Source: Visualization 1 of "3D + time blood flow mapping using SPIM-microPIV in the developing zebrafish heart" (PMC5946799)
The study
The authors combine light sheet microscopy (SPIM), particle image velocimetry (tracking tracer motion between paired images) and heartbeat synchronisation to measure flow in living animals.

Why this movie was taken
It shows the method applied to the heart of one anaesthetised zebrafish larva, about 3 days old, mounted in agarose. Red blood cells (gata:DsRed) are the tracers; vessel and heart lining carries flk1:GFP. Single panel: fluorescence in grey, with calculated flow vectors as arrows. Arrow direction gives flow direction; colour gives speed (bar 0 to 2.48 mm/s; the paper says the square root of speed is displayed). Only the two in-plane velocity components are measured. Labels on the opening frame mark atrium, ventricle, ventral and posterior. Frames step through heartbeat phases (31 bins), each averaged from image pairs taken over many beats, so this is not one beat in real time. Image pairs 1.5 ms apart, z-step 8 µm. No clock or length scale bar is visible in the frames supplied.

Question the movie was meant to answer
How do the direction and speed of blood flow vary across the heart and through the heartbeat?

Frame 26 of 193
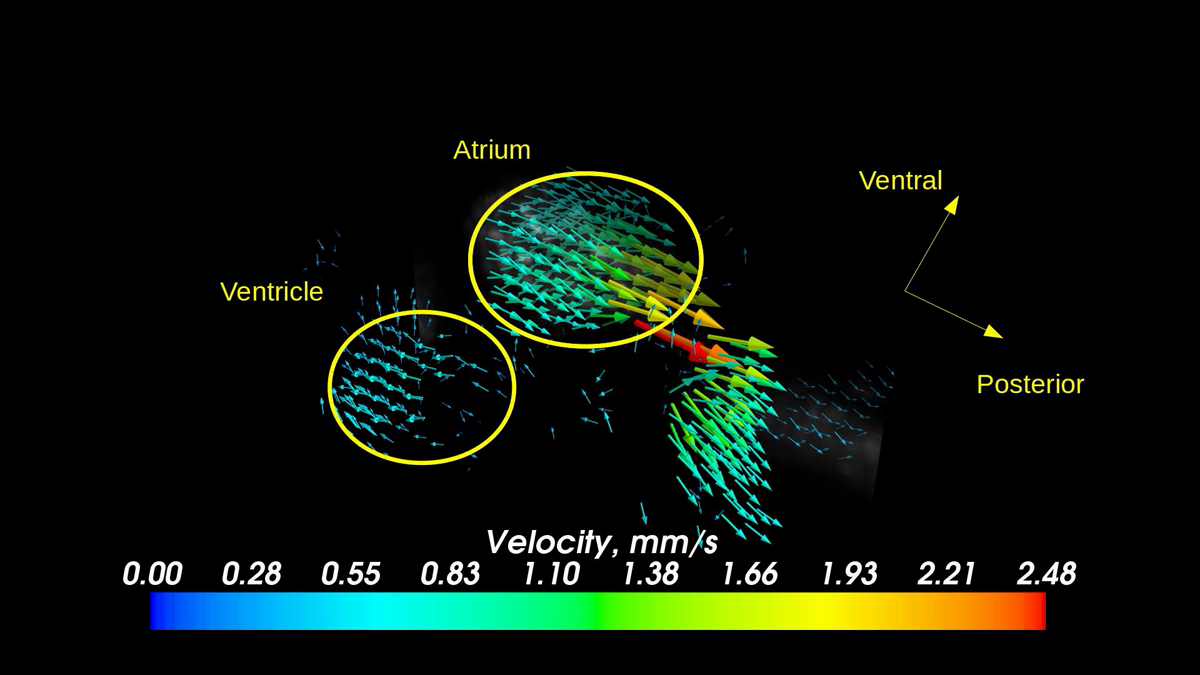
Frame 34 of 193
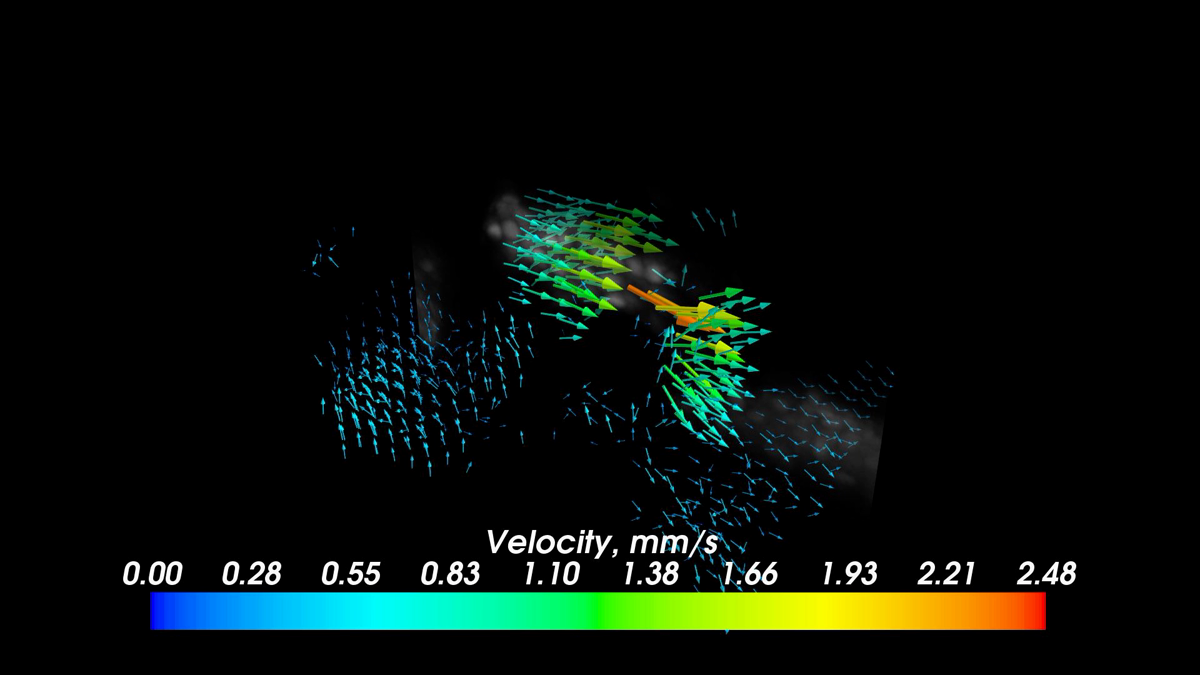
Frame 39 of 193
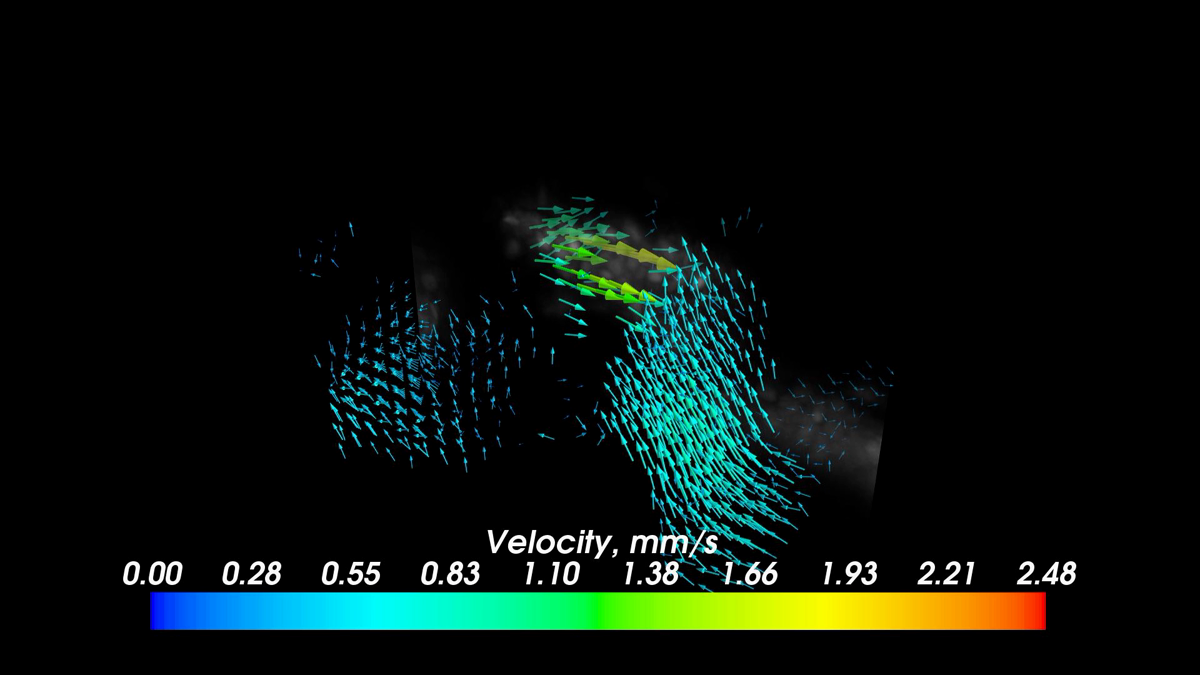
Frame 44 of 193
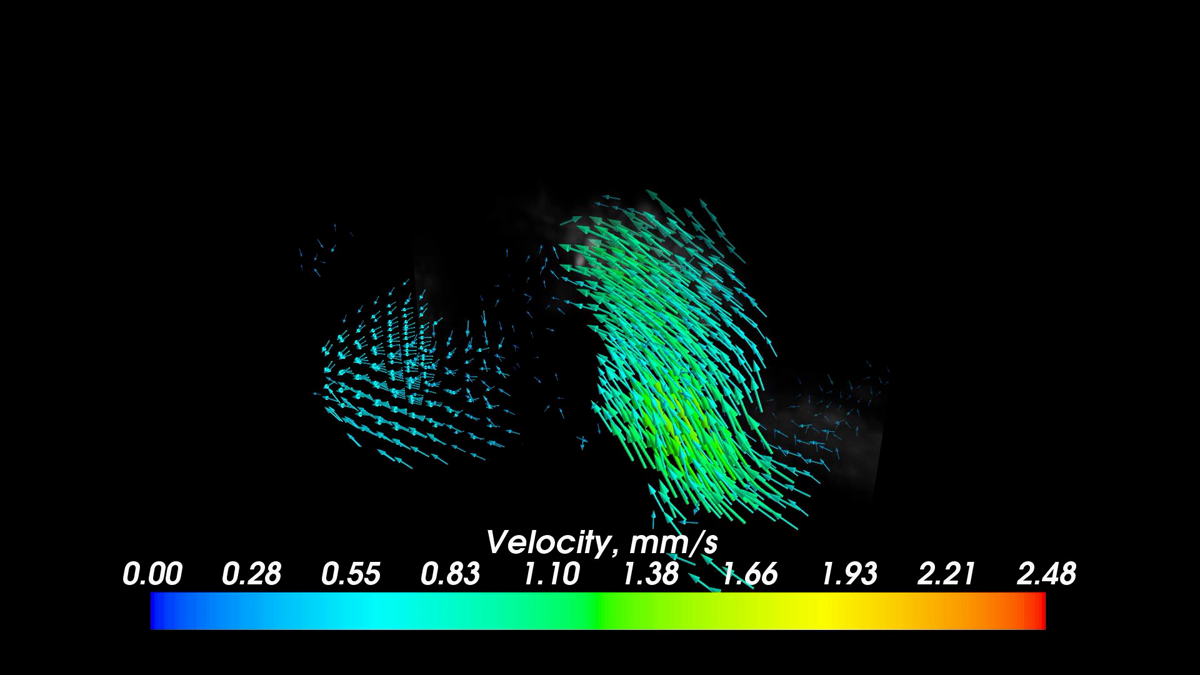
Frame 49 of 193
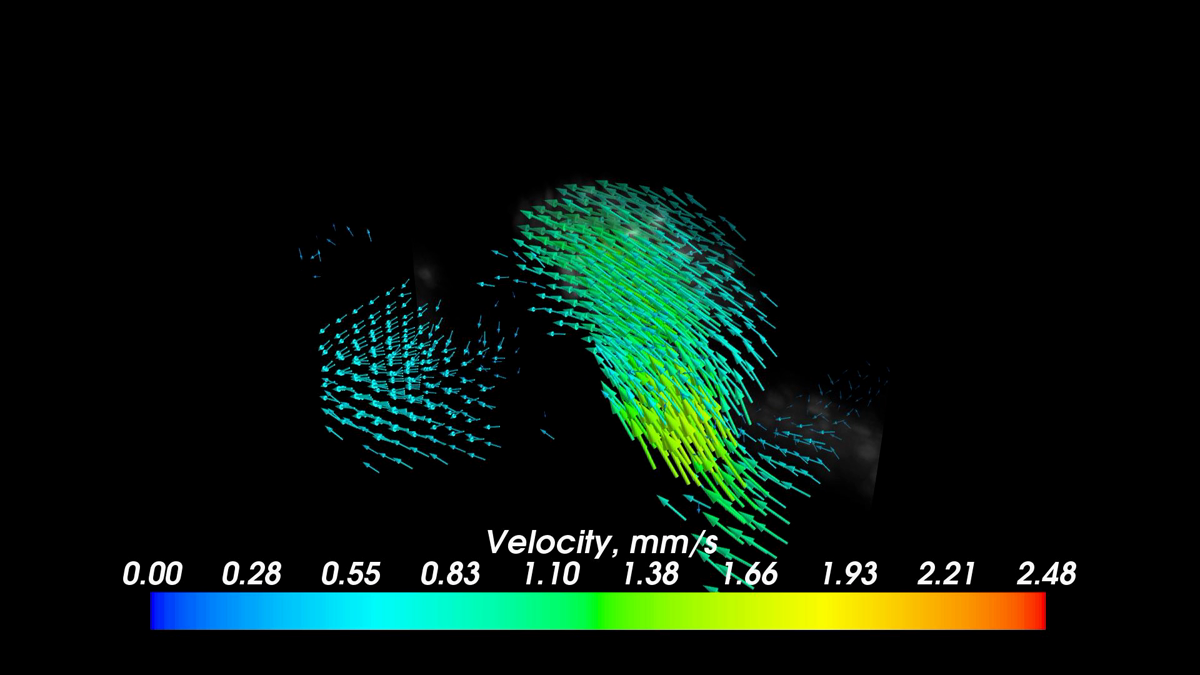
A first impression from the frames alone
Atrial emptying and venous refilling run at the same time and meet head-on. Seen: at frame 34 blood at the neck still runs posteriorly near 2.3 mm/s, but the region further out toward the vein is already slow and disordered. At frame 39 a broad stream (about 0.6-0.9 mm/s) runs inward there, while the anterior atrium still empties posteriorly at up to about 1.7 mm/s. By frame 44 only inflow remains. Reversal therefore appears first on the venous side and reaches the contracting part last. Inference: two streams can converge only if blood leaves the plane or the space between them expands. An expanding venous end would mean relaxation travels from the venous pole forward, behind the contraction, so the anterior atrium squeezes into a part that is already relaxing. Alternatives are overlap of two depths, or averaging of beats that reverse at slightly different phases.

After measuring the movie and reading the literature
Venous inflow starts before the atrium stops emptying
In one of 31 phase steps of a beat-averaged map from one zebrafish larva, blood already flows in at the venous end of the atrium while the front of the atrium still pushes blood backwards; why is untested, though a venous-first relaxation would fit.

What cannot be tested comes first. The claim that the venous end relaxes before the front of the atrium needs per-slice flow, wall movement and single-beat image pairs. None is available in the rendered movies, so the cause is inference.

What is seen: when this larval atrium contracts, much of its blood is thrown backwards into the sinus venosus (SV). At bin 34 the neck still ejects posteriorly and the distal SV is slow, though 14 of 16 separable arrows there still point outward. At bin 39 the SV and neck carry a coherent inward stream while the anterior atrium still ejects posteriorly. At bin 44 nearly everything flows inward. Coherent opposition thus occupies 1 of 31 bins, in one fish. Only one step is resolved: venous side first, anterior atrium next. The streams meet obliquely, 132-136 degrees apart. Labelled speeds are probably square roots of real ones.

Two signs favour a venous-first wave. From bin 34 to 39 the vector-filled anterior area falls 40% while the posterior rises 59%. At the start of contraction the SV stream turns outward while the atrial body still moves forward. Zebrafish activation is known to run from the SV across the atrium.

Several measurements count against a firm reading. The posterior area was still shrinking up to bin 34. Splitting arrows by brightness into those in front of and behind the displayed plane puts inflow mostly in front and outflow more behind, so depth overlay explains some of the picture. Within the front set alone, however, both directions occur and abut. Flow at one atrial window swings from outward to inward between adjacent bins, so averaging may sharpen a moving front. Enlarged, Fig. 10 shows single pairs falling continuously toward zero, with no inward cluster in the last outward bin, though two pairs stay outward in the next. That is one window. Passive recoil of the SV remains possible.

The paper plots the net reversal, and its caption calls flow near full contraction 'complex and bidirectional' and its least reliable phases. I found no mention of where each direction lies or which reverses first. Earlier work describes peristaltic atrial motion from the inflow tract. What remains new is small: the placement and order of two opposed streams in one phase bin of one anaesthetised fish. Per-slice divergence against flk1:GFP wall displacement would decide the cause.

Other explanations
(a) Depth overlay, about 20%. The view projects all planes; inflow is about 92% front-class while outflow is about 60% rear-class, and v002 shows the SV stream offset in depth at another phase. Against: both directions occur in the front class and abut there (y 260-340). (b) Phase-bin averaging of a fast reversal, about 15%. Flow at Fig. 10's window swings from +6.7 to about -4 px between adjacent bins. Against: in the enlarged Fig. 10, single pairs around 0.419 rad fall from strongly outward to about zero with no inward cluster; two pairs near the 0.628 bin are still outward at +14 to +16 px. This tests one window only, and matching bin 39 to 0.419 is inferred. (c) Passive SV recoil, venous inertia or sideways/out-of-plane drainage without active relaxation, about 10%; not separable here. (d) Unreliable vectors near full contraction, about 5%: the authors call these their least reliable phases, but SV and neck inflow is coherent (R 0.96-0.99).

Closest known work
Nearest: PMC5946799 (opened), same data: reports regurgitation and bidirectional flow near full contraction; left as new is only the location and order of the two directions in one bin. PMC2430899 Chi 2008 (opened, passages): activation SV > atrium > AV canal; no blood flow. PMC3751826 Lee 2013 (opened, passages): peristaltic atrial motion from inflow tract to AV canal at 20-30 hpf, said to prevent backflow into the inflow tract; here backflow is strong at about 3 dpf. PMC2773122 Vermot 2009 (opened, passages): reversing flow, mainly at the AV canal. PMC8284633 (opened, passages): reversal across valves at 3 dpf, ventricular focus. PMC7403774 (opened, passages): mouse E9.25, opening/closing offset 20-30 ms along the outflow tract. PMC10185342 (opened, passages): atrial isochrones 48-96 hpf. PMC10485058 (opened, passages): retrograde flow into the SV in adult nr2f1a mutants, not wild type. PMC3790852 and PMC7914448 (opened, passages): no account of this found.

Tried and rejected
Automatic single-arrow segmentation merged touching arrows and gave unreliable signs in dense regions; used only for the sparse distal SV at bin 34. Grey red-cell signal moved posteriorly (centroid x 573 to 617, bins 34 to 39) but then back to 605 at bin 44 and is sparse. The brightness-based depth split uses unsigned axes, so it is meaningful only at bin 39, where signs were read by eye. v002 could not test phase order. Several literature searches returned mainly clinical papers.

